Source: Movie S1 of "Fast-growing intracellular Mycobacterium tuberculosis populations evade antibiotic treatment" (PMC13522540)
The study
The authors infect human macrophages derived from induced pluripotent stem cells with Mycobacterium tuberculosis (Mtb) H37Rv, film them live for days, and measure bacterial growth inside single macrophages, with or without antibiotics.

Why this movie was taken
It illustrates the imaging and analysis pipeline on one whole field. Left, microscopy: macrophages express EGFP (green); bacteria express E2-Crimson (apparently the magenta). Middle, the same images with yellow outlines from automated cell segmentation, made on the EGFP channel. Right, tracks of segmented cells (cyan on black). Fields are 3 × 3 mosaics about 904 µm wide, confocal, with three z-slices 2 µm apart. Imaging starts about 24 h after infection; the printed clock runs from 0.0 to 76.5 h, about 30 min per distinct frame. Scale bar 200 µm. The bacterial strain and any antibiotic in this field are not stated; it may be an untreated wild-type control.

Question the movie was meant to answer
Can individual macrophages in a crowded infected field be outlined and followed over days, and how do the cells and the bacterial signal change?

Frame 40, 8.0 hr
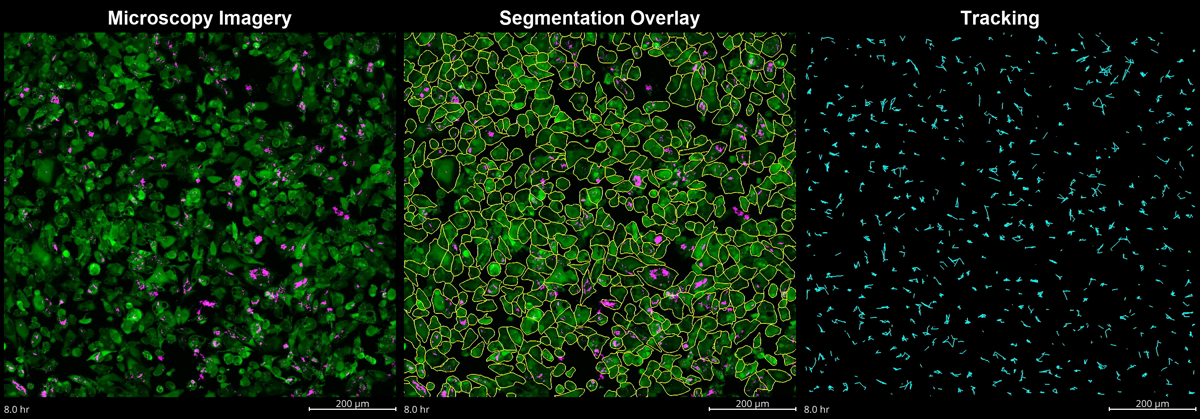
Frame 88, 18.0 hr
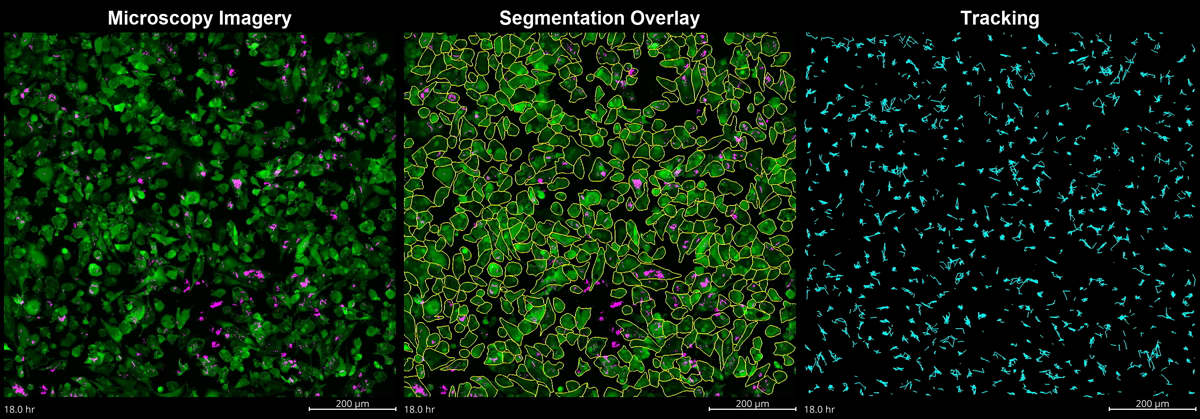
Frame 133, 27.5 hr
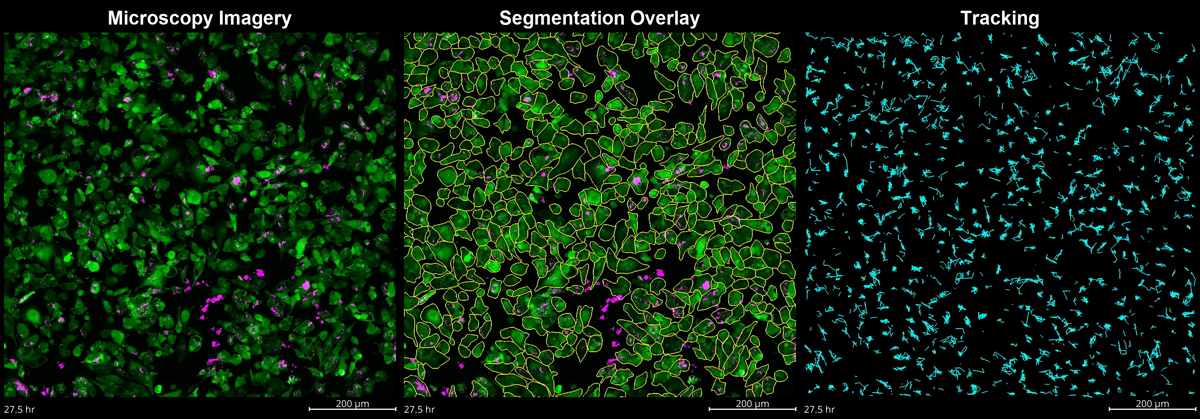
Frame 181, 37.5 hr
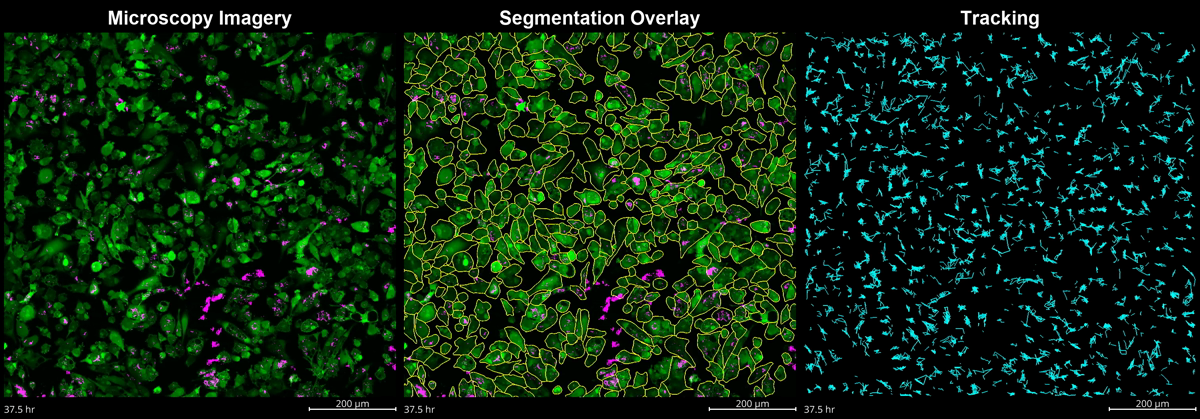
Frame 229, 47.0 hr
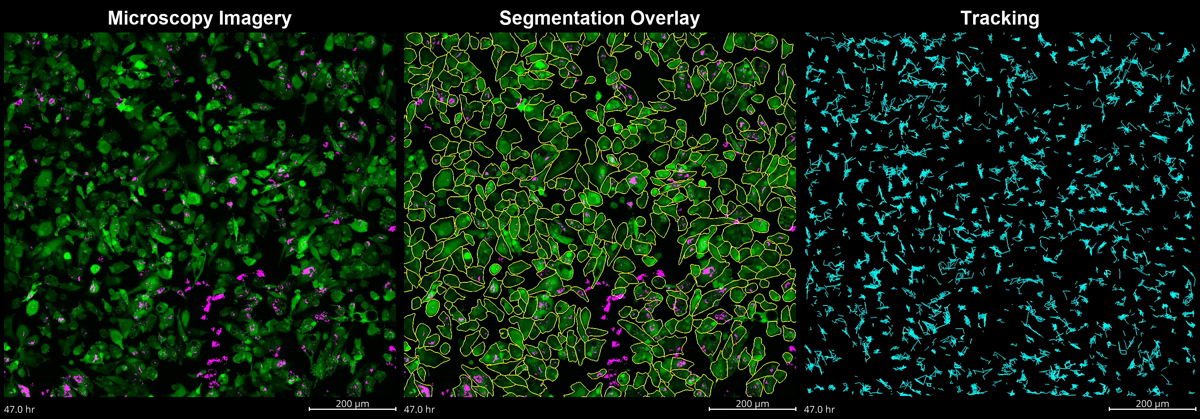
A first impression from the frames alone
Exposed Mtb persists for days without measurable growth. Frames and notes: bare clumps in the lower-middle gap stay uncleared to the end, and two isolated ones keep their area for 55 to 66 h. Established: Mtb can grow in dead human macrophages at about a day per doubling, so several-fold expansion would be expected. Inference: the bacteria may be drug-exposed, dead, starved, or growing in height beyond the three focal slices. Stable E2-Crimson could outlast viability.

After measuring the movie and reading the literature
Bare bacteria clumps, and whole field, barely grow
Clumps of tuberculosis bacteria left behind by dead macrophages hardly grow for two days or more, but total bacterial signal in the rest of this field is flat too, resembling the paper's high-dose antibiotic wells more than its untreated ones.

The treatment and strain of this field are not stated, and the raw data could not be reached, so the cause below is inferred.

When an infected macrophage dies, its tuberculosis bacteria can be left on the dish as a bare clump. The first reader saw such clumps persist without spreading. That holds in this one field: of the isolated, stationary bare clumps, 0 of 3 followed from 15 h, 0 of 7 from 30 h and 0 of 10 from 45 h doubled, with one reaching 1.5-fold. The clearest gained 1.15-fold in area and 1.18-fold in signal over 61 h. Growth is thus small, not zero. Adding artificial growth to five clumps showed that a doubling would have been seen. Human macrophage studies report extracellular doubling at about 36-39 h and about a day in dead cells.

The more important result is that the rest of the field is flat as well. Total bacterial area at 72-76 h is 0.95-1.04 of its 2-6 h value. Bare area rises from 166 to 1417 pixels while in-cell area falls from 3571 to 2410. Bacteria are mainly changing compartment as hosts die, so exposure cannot be singled out as the reason for arrest. I did not track individual in-cell populations, and sixteen tiles vary from 0.46 to 1.62.

Display scaling is the main technical worry, since bright percentiles are strikingly constant and clumps are near saturation. In-cell red background and dim pixels are constant, and hiding a doubling would need dimmer peaks than seen. Movies S2 and S3, reduced to the same pixel size, show clear growth, but neither lets a bare clump be followed.

Supplementary Fig. S4 suggests the reason. All plotted wild-type control wells end at about 2.3-fold or more; high-dose wells stay near 1, which the text calls flat. Untreated ΔRD1 wells also grow. I put antibiotic treatment at 0.65. Against it, the text cites Movie S1 beside 'This control assay', and the legend names no drug. That is an ambiguity, not proof of mislabelling.

So the observation is confirmed, and drug exposure is the best of the reader's options, but no separate phenomenon of exposed, arrested bacteria is shown. Arrest at high dose is already in the source paper; persistence of fluorescence after bacterial death is a known caution. What remains new is a small description of bare clumps in one field. The next step is the well's metadata and raw untreated wells.

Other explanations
1. Arrest specific to being outside or exposed, 0.1. For: 0 of 10 clumps doubled. Against: total in-cell signal does not rise either. In-cell loss by host death could mask some growth inside cells, and individual in-cell populations were not tracked.
2. Growth hidden by per-frame display scaling or saturation, 0.1. For: constant bright percentiles, peaks near 255. Against: constant in-cell red background and dim pixels, injected-growth and gain tests.
3. Growth in height beyond the three slices, 0.05. Not testable here.
4. Untreated WT field that grew poorly, 0.12. For: citation with the control assay. Against: every plotted WT control well ends at about 2.3-fold or more.
5. ΔRD1 with drug, 0.12. For: flat wells. Against: frequent release from hosts, whereas the paper says ΔRD1 does not cause substantial cell death.
6. Slow growth of 1.2-1.5-fold in some clumps, 0.3. Seen in a few; not separable from settling, fluorophore accumulation or joining fragments.
Rivals overlap, so they do not sum to 1.

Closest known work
Nearest: PMC13522540 (source, opened). Same assay; Fig. S4 shows flat total Mtb area at EC99. It does not separate bare from in-cell bacteria. What is left as new is a description of 0 of 10 bare clumps doubling in one field of unknown treatment.
PMC5319838 (opened, passages): 90 of 92 dead infected human macrophages had positive bacterial growth, median 24.7 h; extracellular 36.1 h. Same: clumps persist after host death. Differs: they grow. Notes fluorescence may persist after bacterial death.
PMC5350509 (opened, passages): replication in leaky macrophages, faster than in medium alone. Differs: growth.
PMC8217510 (opened, passages): E2-Crimson Mtb area per macrophage before and after 72 h PZA; replication inhibited. Same reporter; endpoint in cells.
PMC9040869, PMC13288934: not opened, search results only.

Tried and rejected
Exposure-specific arrest as a claim: in-cell and total signal do not rise either. Insensitive measurement: injected growth is recovered in 5 clumps and S2/S3 growth is seen; the first, crowded-window injection under-read growth and was replaced. Gain change as sole cause: not supported, not excluded without raw data. Perfectly fixed outlines: dropped, overlap is only 0.45-0.93. Bare clumps in S2/S3 as a growing comparison: not possible.

